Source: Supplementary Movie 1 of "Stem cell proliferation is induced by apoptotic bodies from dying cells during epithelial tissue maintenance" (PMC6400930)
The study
The authors damage a subset of p63-positive basal stem cells in the fin epidermis of living zebrafish larvae, about 4 days post-fertilization, and film how the tissue responds. At this stage the epidermis has two layers, a basal layer and an outer periderm. A GAL4 enhancer trap line (zc1036a) drives the bacterial enzyme nitroreductase fused to mCherry in many of the basal cells; adding the prodrug metronidazole (10 mM, 4-5 h) induces apoptosis in the cells that carry the enzyme.

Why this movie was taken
To follow enzyme-expressing basal cells at high magnification after apoptosis was induced. Single panel, anaesthetised larva. Magenta is nitroreductase-mCherry; cells without it are not visible. Each frame is a maximum intensity confocal projection, so depth is flattened. The legend says one image every 3 min for 2.5 h, but the file has 151 frames, so the time per frame is uncertain. No clock or scale bar is seen in the first and last frames.

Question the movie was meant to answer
How do the shape, arrangement and brightness of the labelled material change over time, if at all?

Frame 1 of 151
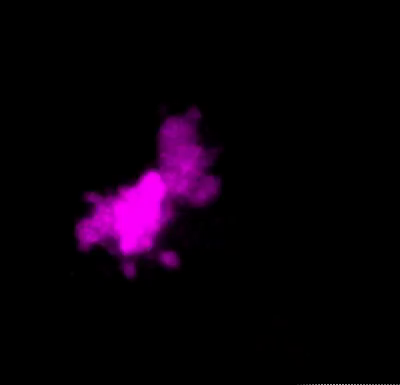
The larval fin epidermis is a living two-layered sheet, with p63-positive basal stem cells lying beneath a flat outer periderm. Healthy basal cells normally fit together as a continuous layer, anchored to the underlying matrix and to their neighbours, and they divide to maintain the tissue. Here only some of them make nitroreductase-mCherry, which is known to convert metronidazole into a DNA-damaging product that drives apoptosis from within. The experiment asks what becomes of these cells' bodies while unlabelled neighbours, which surely fill the dark surroundings, remain alive and able to respond.

A small group of enzyme-carrying cells already looks damaged. Instead of smooth polygonal outlines, they have lumpy edges and knobby extensions, and two small mCherry-positive bodies lie beside the brightest mass, one of them apparently detached. This fits membrane blebbing and early fragmentation, although basal cell protrusions could look similar in a single frame. The brightest cell, or overlapping cells, may carry more enzyme or may have condensed and rounded up through the depth of the projection; its signal is saturated, so small changes there will be hidden. The dimmer neighbours probably express less. Whether the fragments stay put, disperse or are engulfed cannot yet be told.

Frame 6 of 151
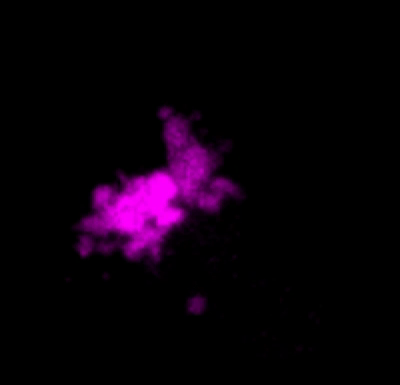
The enzyme-carrying cells are actively reshaping, which supports blebbing and early fragmentation more than a static, already condensed corpse. The brightest mass spreads from a compact block into a cluster of lobes, and gaps open within its mCherry signal. Its dimmer neighbour narrows, pushes out side lobes and ends with a small knob at its tip, still at or near its body. In other apoptotic cells, caspase-activated ROCK1 makes actomyosin contract and drives such blebs; that is probably happening here, though motile protrusions from stressed but living cells are not excluded.

The small body beside the mass, which appears to be the same one throughout, moves well away in the first step, then only creeps. It has therefore left its parent, but why it slows is unclear: it may have been caught or engulfed by an unlabelled neighbour, or may simply have lodged between cells. The second small body loses its distinct form early, perhaps by merging back or moving off.

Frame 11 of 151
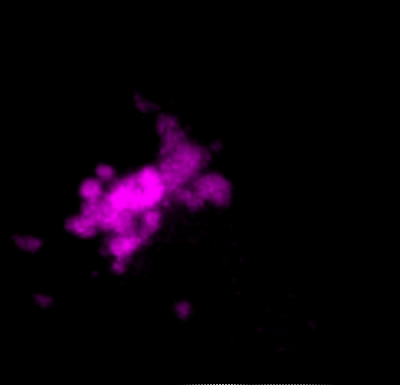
The dying basal cells have moved from blebbing to shedding pieces, which makes purely motile protrusions from living cells a poorer explanation. One mCherry-positive lobe at the edge of the brightest mass stretches outward, breaks free and travels away. The knob on the dimmer neighbour's tip also draws out and separates. A third piece first appears already detached, so its parent is uncertain. On the main mass, two lobes round into discrete blebs that stay attached or close by, and the dimmer cell's side lobe swells. This is what repeated actomyosin contraction pinching off apoptotic bodies would probably look like.

The new pieces are often elongated and move unevenly; the one shed from the mass even comes partway back. Passive drift alone explains that poorly, so unlabelled neighbours or phagocytes may be pushing or carrying them, though engulfment cannot be seen. The earlier body largely keeps its place relative to the mass, consistent with being held or lodged.

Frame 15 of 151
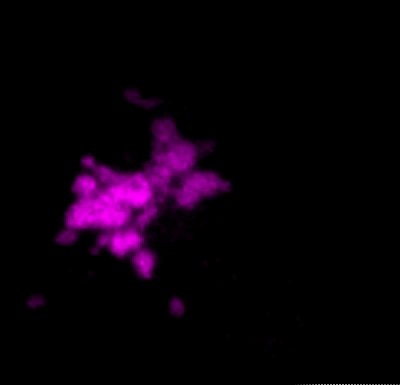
The dying basal cells keep breaking up, but traffic now runs both ways between the mass and its surroundings. A lobe of the brightest mass stretches out on a thin tether, breaks away and moves off. It pauses with a short tail pointing outward, then a body that is probably the same one appears beside the mass's lower lobe. The piece shed earlier on the opposite side creeps back step by step until it touches the mass. Two other outlying fragments barely move, so drift of the whole tissue cannot explain these returns.

Directed returns, and a tail trailing behind the movement, suggest that something living carries the mCherry: perhaps an unlabelled phagocyte, or a neighbouring epithelial cell loaded with debris. Elastic recoil along a strand too dim to see remains possible. Meanwhile a gap opens between the dimmer cell's body and its side lobe, which draws to a point, and the main mass loosens into patchier lobes, consistent with continuing fragmentation.

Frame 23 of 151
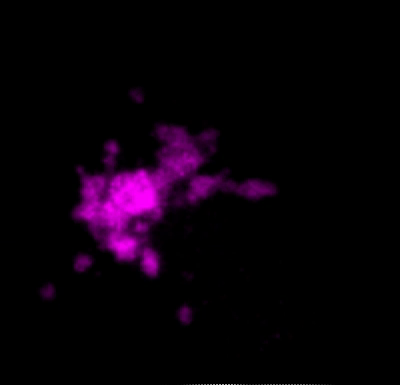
The dying cells keep drawing out pieces, and these shuttle rather than simply scatter. The body touching the mass's lower lobe leaves, reaches the outlying fragment with a short arm pointing back, then is gone from there as a similar body reappears against the lobe and stays. On the opposite side a fragment darts outward and partly returns; the piece nearest the mass at the end may be that fragment or a newly shed lobe. Elastic recoil could pull debris in, but not send it out again, so something probably pushes or carries it. In zebrafish embryos, epithelial cells extend arm-like protrusions that push apoptotic targets about without engulfing them (PMC13522565); unlabelled neighbours could do the same here, as could motile phagocytes carrying debris.

The dimmer cell's side lobe extends a thin process that later ends in an elongated swelling behind a narrow neck, as its base shrinks. Contents have probably moved outward before pinching off, resembling the beaded protrusions of other apoptotic cells, although a neighbour could be pulling. The main mass gathers into a rounder bright core while its outer lobes dim, consistent with condensation, though overlap in depth could contribute.

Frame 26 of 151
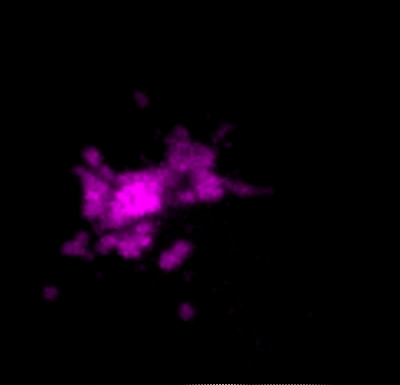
The brightest mass is now splitting along an internal plane. A dark cleft opens between its condensed core and lower lobe and widens until the lobe is nearly cut off, as if contraction, or a cell wedging in between, were dividing one corpse into large pieces. The elongated body at that lobe's edge first seems continuous with it, then breaks away as a two-lobed piece, perhaps carrying lobe material with it. On the opposite flank, two finger-like processes lengthen and one rounds into a terminal knob, so new protrusions are still forming.

The dimmer cell corrects my last note: its outer swelling did not pinch off. It thins to a taper while the side lobe at its base enlarges and brightens, so cytoplasm probably flowed back through a still-open neck. Protrusion is therefore partly reversible here. The most distant fragments hardly move, which again argues against whole-tissue drift.

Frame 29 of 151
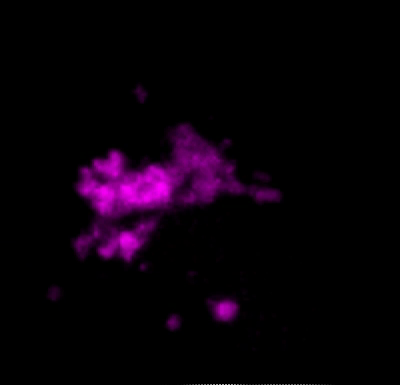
The large piece released from the lower lobe now travels out into the surrounding epidermis, fast at first and then more slowly. It turns as it passes the outlying fragment, then rounds into a compact, brighter body with a short tail pointing back toward the mass. Such shape changes suit a motile cell carrying mCherry debris, or an apoptotic body compacting inside one, though turning in depth could mimic the rounding. The outlying fragment shifts aside as it passes, perhaps pushed by an unlabelled cell.

The dying cells still remodel rather than simply shrink. The finger-like processes thicken and fold back into the flank, and the core, most compact early on, becomes patchy again, so its condensation was not final. The lower lobe briefly flattens and joins the neighbouring fragment, with dim material bridging the cleft; my earlier "nearly cut off" was therefore premature. The dimmer cell's process first beads, then ends in an elongated swelling almost separated from its stalk, suggesting that cytoplasm has flowed outward again.

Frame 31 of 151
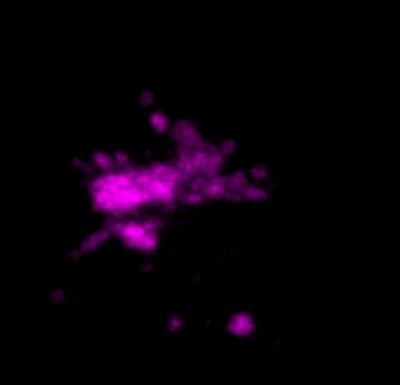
The brightest dying cell keeps shedding material while its remaining body draws together. Its patchy core condenses again into a brighter block as the lobes on its outer flank shrink to small, nearly separate blebs. One finger on that flank points outward, then is gone when a bright round body appears beyond it, near the dimmer cell's tip. That body probably pinched off the finger and moved in a single step; it is brighter than the dimmer cell, which makes that cell a less likely parent.

The dimmer cell's distal swelling did not detach. Its thin stalk refills, then the process shortens and broadens, so cytoplasm has probably returned again, consistent with cycles of contraction and relaxation. The lower lobe also compacts, while its flanking fragment stretches into a rod.

The travelling body elongates along its path, advances faster, then rounds up without its tail. The outlying fragment barely moves overall, so this motion is local, favouring transport by a motile cell, though no carrier is visible.

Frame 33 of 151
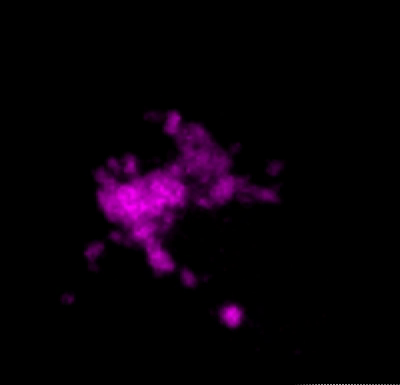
The lower lobe of the brightest dying cell now reaches outward while nearby debris travels inward. It lengthens from a compact block into a finger pointing roughly at the outlying fragment. That fragment elongates and comes well in, ending just beyond the finger's tip, so it was not permanently lodged as I suggested. The travelling body also reverses, mostly in the first step. The whole group shifts slightly sideways together, but too little to explain these movements. The convergence could reflect a motile, unlabelled cell pulling both, or dim strands between them drawing tight; neither is visible.

The cleft at the lobe's base then fills with mCherry as the core spreads and loses its brightest, condensed look. Cytoplasm may be flowing back through a remaining connection, although overlap in depth could also hide the gap. Elsewhere fragmentation continues: the rod beside the lobe breaks into beads, leaving a separate outer piece. The bright body near the dimmer cell dips toward the mass, then comes up against that cell's tip, where contact or fusion cannot be distinguished.

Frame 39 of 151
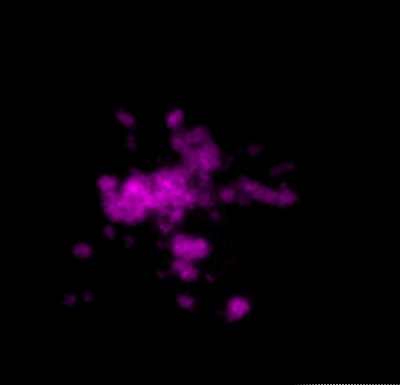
The brightest dying cell now sheds its whole lower lobe. The lobe first reaches out until its tip meets the outlying fragment, then draws back. The bridge refilled in my last note thins and a dark gap opens at the base, so any backflow through it was temporary. The freed piece stretches into a line of beads and divides in two; the outer part is larger at first, then the part nearest the mass. Either mCherry-filled cytoplasm still passes between them or the pieces have swapped places. Such remodelling after release suggests residual contractility in the apoptotic body, or handling by an unlabelled neighbour.

The dimmer cell also breaks up, abruptly: in the last step its side lobe and process become an elongated arm almost cut off from the body, leaving only faint material between them. Earlier retractions of this process make permanent separation uncertain.

On the mass's outer flank, a bleb separates and is lost as a small body appears farther out, possibly the same one. The travelling body stays nearly in place while changing shape, so transport has paused there.

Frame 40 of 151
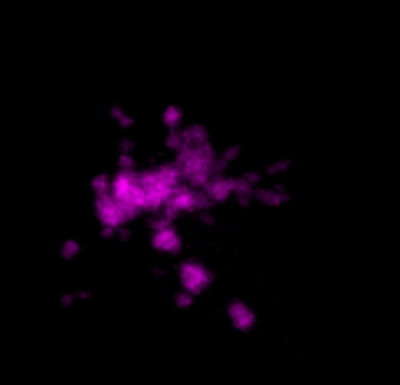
The pieces shed from the brightest dying cell are being repartitioned, so an apoptotic body here is not yet a sealed, final unit. In one step the inner piece of the freed lower lobe shrinks and rounds up against the mass, where dim mCherry spans the gap. The outer piece moves outward, enlarges and rounds beside the outlying fragment, which hardly moves. Most simply, the two-lobed inner piece split, with one half drawn back and the other joining the outer piece. Residual contraction or an unlabelled cell pulling could do this; the outlying fragment's stillness argues against tissue drift.

The dimmer cell's arm changes similarly: its outer part shrinks and fades while its base enlarges and rejoins the main group. Last note's apparent cut-off was therefore probably not a lasting separation, though overlap in depth could fake the rejoining.

The mass itself grows patchier, with separate bright clumps and a new small bleb at its edge, so its breakdown continues.

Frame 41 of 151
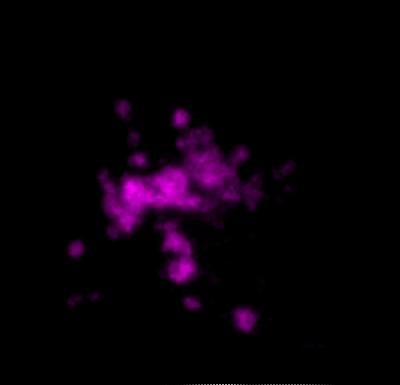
The dying basal cells keep exchanging ground between shedding and retrieval. The outer piece of the freed lower lobe reverses and comes back toward the mass, while the inner piece sends a curved arm to meet it, so the two look joined again. The isolated fragments all shift slightly the other way, so tissue drift cannot explain this return. A strand too dim to see may have shortened, or one motile, unlabelled cell may hold both pieces; contact in projection does not prove shared cytoplasm. The dim link from the inner piece to the mass meanwhile fades, leaving a clearer gap there.

The mass gathers into two brighter clumps as a small bleb on its opposite flank separates, probably a newly shed apoptotic body. In the dimmer cell, the arm's far part largely disappears and its base broadens, leaving a separate dim remnant. This again fits partial retraction, though a faint outer piece could have moved out of view. A stalked knob brightens on its flank, so blebbing continues.

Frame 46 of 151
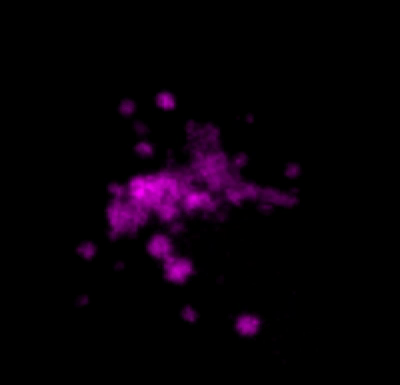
The dimmer dying cell pushes its arm out again, while a remnant next to it rounds up without rejoining. After last note's retraction, the arm returns as a thin process tipped by a knob, shortens and thickens, then lengthens into a finger. Cytoplasm probably still flows through its base. The separate remnant becomes a compact body and stays put, so that pinch-off looks lasting.

The freed pieces of the lower lobe settle too: the inner one rounds up and swings round beside the outer one, and the two stay as touching spheres, clear of the mass. Rounding suits loss of contractile activity or sealing, though one phagocyte holding both would look similar.

The core briefly gathers into a single bright block, then loosens, and a bright clump stands out at the edge facing the dimmer cell. The flank bleb darts outward and partly returns, while the round body beyond the dimmer cell's tip moves steadily away, favouring contact over fusion there. Their differing paths suggest local handling by unlabelled cells.

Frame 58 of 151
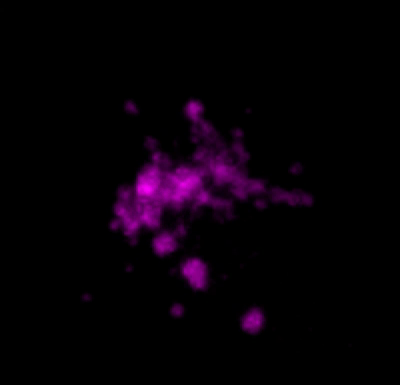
The freed lower-lobe pieces had not settled, as I suggested: the outer one is still being moved around. It leaves its partner quickly, swings outward, stops beside the small outlying fragment, then returns to touch the inner piece, flattening as it comes, and finally sets off again as an elongated body. The inner piece hardly moves meanwhile, so the two are separate bodies rather than a sealed pair, and one cell holding both firmly is unlikely. A patrolling cell carrying the outer piece, or epithelial protrusions pushing it, would explain the round trip, though neither is visible.

The brightest mass takes back a shed body. A fragment off its outer flank, parked for several frames, creeps in and is gone as a separate object just when that flank fills and brightens, so it has probably rejoined or come to overlap. The flank then breaks into lobes with gaps between them.

The round body beyond the dimmer cell's tip also comes back and stays against it. That cell then narrows and frays into beaded processes, while its long arm thins repeatedly at the base and ends almost separate. Fragmentation thus continues in both cells, with little net dispersal of debris.

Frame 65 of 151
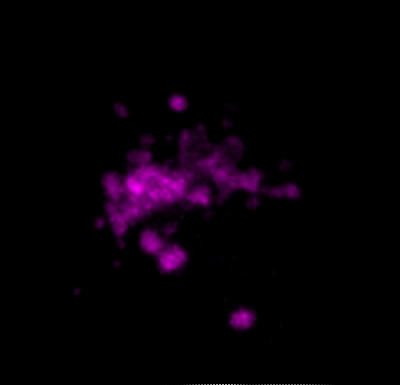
The debris is being gathered rather than dispersed. The outer piece of the freed lower lobe did not travel far after setting off: it comes straight back, flattens against the inner piece, parts briefly as a compact, brighter body, then settles beside it again. The inner piece and distant fragments share only a slight drift, so this movement is local.

The small outlying fragment disappears in a single step, after keeping nearly the same place for several frames. The outer piece, still some distance away, becomes broader and lobed at that moment, but it and its partner gain no clear mCherry, so collection by the outer piece is unsupported. The fragment may have ruptured and released its soluble contents, as apoptotic bodies can (PMC12401683), or it may have been taken away or left the imaged depth.

The dimmer cell lets go of the round body at its tip. Their link thins, a knob is left behind, and the frayed tip draws back, leaving a clear gap. Its arm breaks, refills and thins again, so that bridge still passes cytoplasm intermittently. The brightest mass turns granular, with blebs rounding up around its edge, consistent with continuing apoptotic fragmentation.

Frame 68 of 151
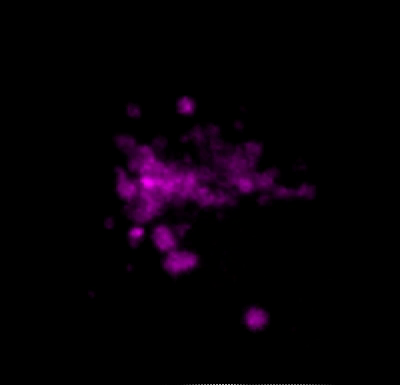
The brightest dying cell sheds another apoptotic body, this time from the tapered lower flank on the side away from the dimmer cell. In the first step the taper's tip separates while the flank behind it draws back. The freed piece then compacts and brightens over the next two steps, keeping a faint tail that points away from its parent. Contraction concentrating mCherry in a sealed fragment would probably look like this, although rotation in depth could add to the brightening.

The same cell pushes a dim lobe outward from its opposite flank, so shedding and protrusion continue together. Its discrete lobe facing the dimmer cell spreads into a strip, and the dimmer cell's arm refills at its base, again suggesting that cytoplasm still passes. That cell's upper edge breaks into pale blebs.

Cells and isolated fragments mostly shift sideways together, indicating tissue or animal movement rather than transport. The lower-lobe pair stays together, but the outer piece rounds and then elongates, so it is still being deformed.

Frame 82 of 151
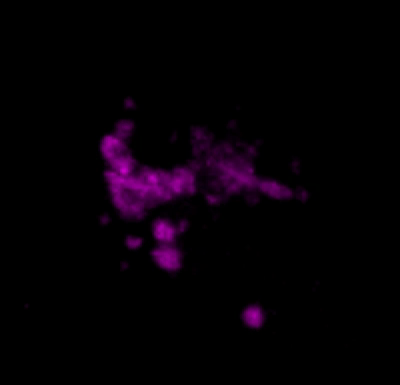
The two dying cells come apart as the brighter one redistributes its contents. The strip joining it to the dimmer cell hollows out, then gives way to a dark gap, and the brighter cell's facing end becomes blunt. They may have been separate corpses that only overlapped. Its condensed core breaks into several weaker clumps while its outer lobe swells, narrows at the neck without detaching, then lengthens into a thick arm tipped by a knob. Residual contractility could drive this, or an unlabelled cell could be pulling it or occupying the hollow beside it.

The round body released by the dimmer cell vanishes in one early step, with no dimming beforehand and little movement. Neither cell gains a matching amount of mCherry in that step, so rejoining is unlikely; membrane rupture releasing soluble mCherry fits, although removal from the imaged volume is possible. The newly shed apoptotic body behaves differently: it stays nearby but fades steadily. Because the distant travelling body stays bright, bleaching explains this poorly, and degradation, slow leakage or movement in depth is likelier. The dimmer cell's arm almost separates, retracts and re-extends as a thick finger, while the outer lower-lobe piece swings beneath its partner.

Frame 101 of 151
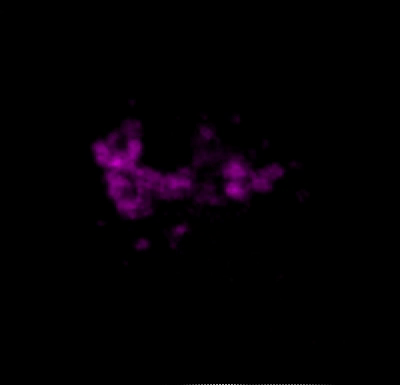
The large shed apoptotic bodies vanish abruptly while the dying cells' remains stay behind. The distant travelling body and the inner lower-lobe piece are lost in the same single step, and the outer piece goes three frames later, leaving only small fragments nearby. Each keeps its brightness and nearly its place until its last frame. In the first of these steps the main bodies, the small fragments and the outer piece touching the lost inner one keep their signal, which argues against gradual digestion, bleaching or a general focus shift. Membrane rupture spilling soluble mCherry would look like this; in culture, apoptotic bodies lyse within hours of forming (PMC12401683). An unlabelled cell carrying them out of the imaged volume remains possible, though none of the three is seen to move off first.

The brightest cell's outer lobe broadens and hollows into a ring, and a second cavity opens in its body. Vacuoles or indenting unlabelled cells could produce these. Last note's separation was not lasting: dim material bridges the two cells again before a rounded gap opens there. The dimmer cell, meanwhile, gathers mCherry into two bright clumps, consistent with condensation into new apoptotic bodies, as its arm retracts, re-extends thinly and thickens.

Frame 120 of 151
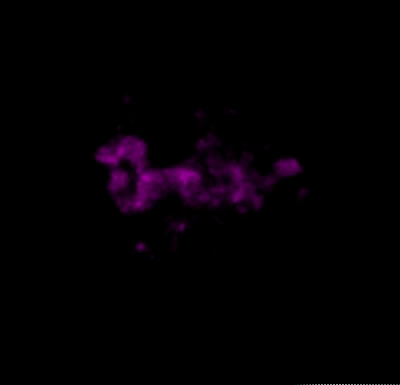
The dying cells keep redistributing their contents, but little of it is released. In the brightest cell, the outer lobe's ring closes first, and the lobe draws together into a compact, bright block. Its tip is left behind as a separate round body that hardly moves, then is almost wholly lost in the last step. The lobe dims rather than brightens in that step, so the body did not simply rejoin it, and the loss is too abrupt for slow degradation; rupture, removal or a shift in depth fits better. The lobe then shortens and bulges sideways.

Meanwhile the cavity in the body enlarges. Cavities that close and reopen suit an indenting unlabelled cell or shifting cytoplasm better than one stable vacuole. The bridge toward the dimmer cell narrows as mCherry gathers into a bright clump within it, then refills, so some contents probably still flow there.

The dimmer cell's two clumps spread into granular material, so they were not condensing into lasting apoptotic bodies as I suggested. Its arm retracts, then ends in a swelling joined by a faint link. The two small fragments below the bridge stay in place and shrink, consistent with local digestion, though bleaching may contribute.

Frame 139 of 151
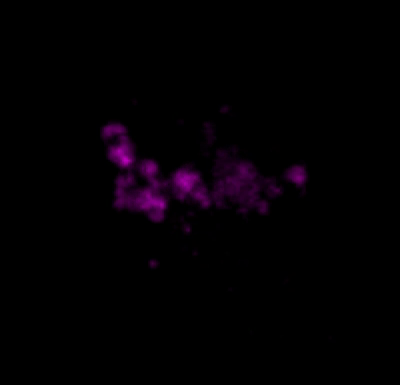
The brightest dying cell is dividing into several large pieces rather than shedding small bodies. Its cavity widens, then breaks open where the outer lobe pulls away, so it was probably a gap between lobes or an indentation by an unlabelled cell, not a sealed vacuole. The lobe stretches into a rod, separates, briefly touches a knob on the body again, and ends apart with a new hollow near its tip. It swings outward while the small fragments below shift the other way, so tissue drift cannot explain this; residual contraction or pulling by a neighbour could.

The clump in the bridge rounds up as its links thin, touches the body once more, then ends as an almost separate mass, probably a forming apoptotic body. The dimmer cell loses its brighter patches and becomes evenly granular, suggesting dispersed contents, while the swelling on its arm rounds up across a gap. Earlier reconnections leave both separations provisional. The small fragments persist, so local digestion, if present, is slow.

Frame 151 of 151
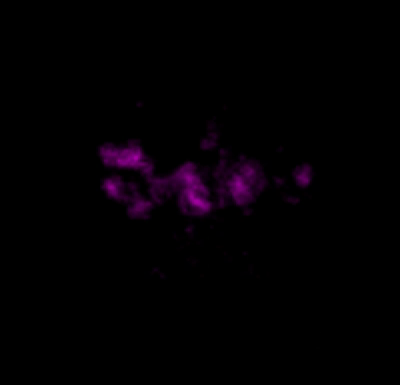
The brightest dying cell redistributes its remains instead of dividing cleanly. Its outer lobe rejoins the body, leaves its tip behind as a round body and thins to a finger, while the main body gathers mCherry into a broad crescent. The exchange then reverses: the body quickly hollows and breaks into weaker clumps as the lobe swells abruptly and the neighbouring bridge clump lengthens and brightens. Total mCherry changes little during the reversal, so most of what the body loses has probably flowed into the lobe and clump, though overlap in depth or an unlabelled cell pushing pieces together could contribute. The round body goes from its place as the lobe swells and may have merged, but it held only about a quarter of the signal the lobe gained. The bridge clump was therefore not the nearly separate apoptotic body I described.

The dimmer cell regains a brighter core, so its even dispersal was temporary. The swelling on its arm briefly reconnects, then ends apart again. The fragments below fade and scatter, consistent with slow clearance. As the movie ends, both corpses are still being remodelled, and engulfment by living neighbours remains an inference.

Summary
Nitroreductase turns metronidazole into a toxic product inside p63-positive basal cells, which then die by apoptosis within a living epidermis. Times are approximate: 151 frames over the stated 2.5 h means about 1 min each, but a 3 min interval would make the movie 7.5 h.

The dying cells already bleb at frame 1. By frame 11 (about 10 min) they shed mCherry-positive apoptotic bodies, probably through actomyosin contraction. A cleft isolates the brightest cell's lower lobe by frame 26 (25 min), and the lobe comes free and divides by frames 39-40 (about 40 min). Fragments then travel, return and regroup through frame 68 (67 min), while the main bodies protrude, retract and partly reconnect. The large outlying bodies vanish abruptly, two at frame 89 and one at frame 92 (about 88-91 min), without moving off first. At frame 151 (150 min), dimmer, hollowed remnants are still exchanging contents. Neighbours or phagocytes may move and clear debris, but neither is visible; in this same fin system, healthy basal stem cells engulf debris and macrophages account for only a minor part (PMC11578469).

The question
The movie answers this clearly for shape and arrangement, and partly for brightness. Compact, lumpy dying cells (frame 1) become lobed and clefted (frame 26), then a cluster surrounded by separate rounded bodies (frames 40 and 68), and finally patchy remnants with few bodies around them (frame 151). Fragmentation is not one-way, because pieces return and bridges refill. The initially saturated core loses its mCherry peak, and total displayed signal falls to about a quarter. Bleaching is probably not the whole cause: from about frame 50 to frame 88 the stationary distant body dims by about 12%, while the main group dims by about 24%. Early saturation and depth changes still prevent a measure of real protein loss. The movie does not show which cells take up the debris.

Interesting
Shed bodies make out-and-back trips (frames 11-65) while other fragments stay nearly still. Recoiling strands explain returns but not repeated departures, so I am moderately confident that living cells push or carry them. Epithelial arms push apoptotic targets in zebrafish embryos (PMC13522565), so a motile carrier is not required. Labelling macrophages and basal cell membranes in separate channels during faster volumetric imaging would separate the two.

The dimmer cell's arm repeatedly thins, almost separates and thickens again (frames 23-82), and late in the movie the brightest cell's body and lobe trade mCherry back and forth (frames 139-151). Cytoplasm may flow through necked bridges, making fragmentation partly reversible. My confidence is moderate, because overlap in depth could mimic reconnection. Photobleaching the arm and watching for recovery, with a membrane marker, would test continuity; ROCK inhibition would test contractility.

Several detached bodies keep their brightness for many frames, then go in a single step (frames 60, 71, 89, 92 and 120), while others fade slowly in place. Sudden loss without movement suggests membrane rupture and release of soluble mCherry, which apoptotic bodies can undergo (PMC12401683), rather than gradual digestion. Confidence is low to moderate, because removal between frames or from the imaged depth could look the same. A membrane marker with a membrane-impermeant dye, in deeper and faster stacks, would distinguish rupture from removal.

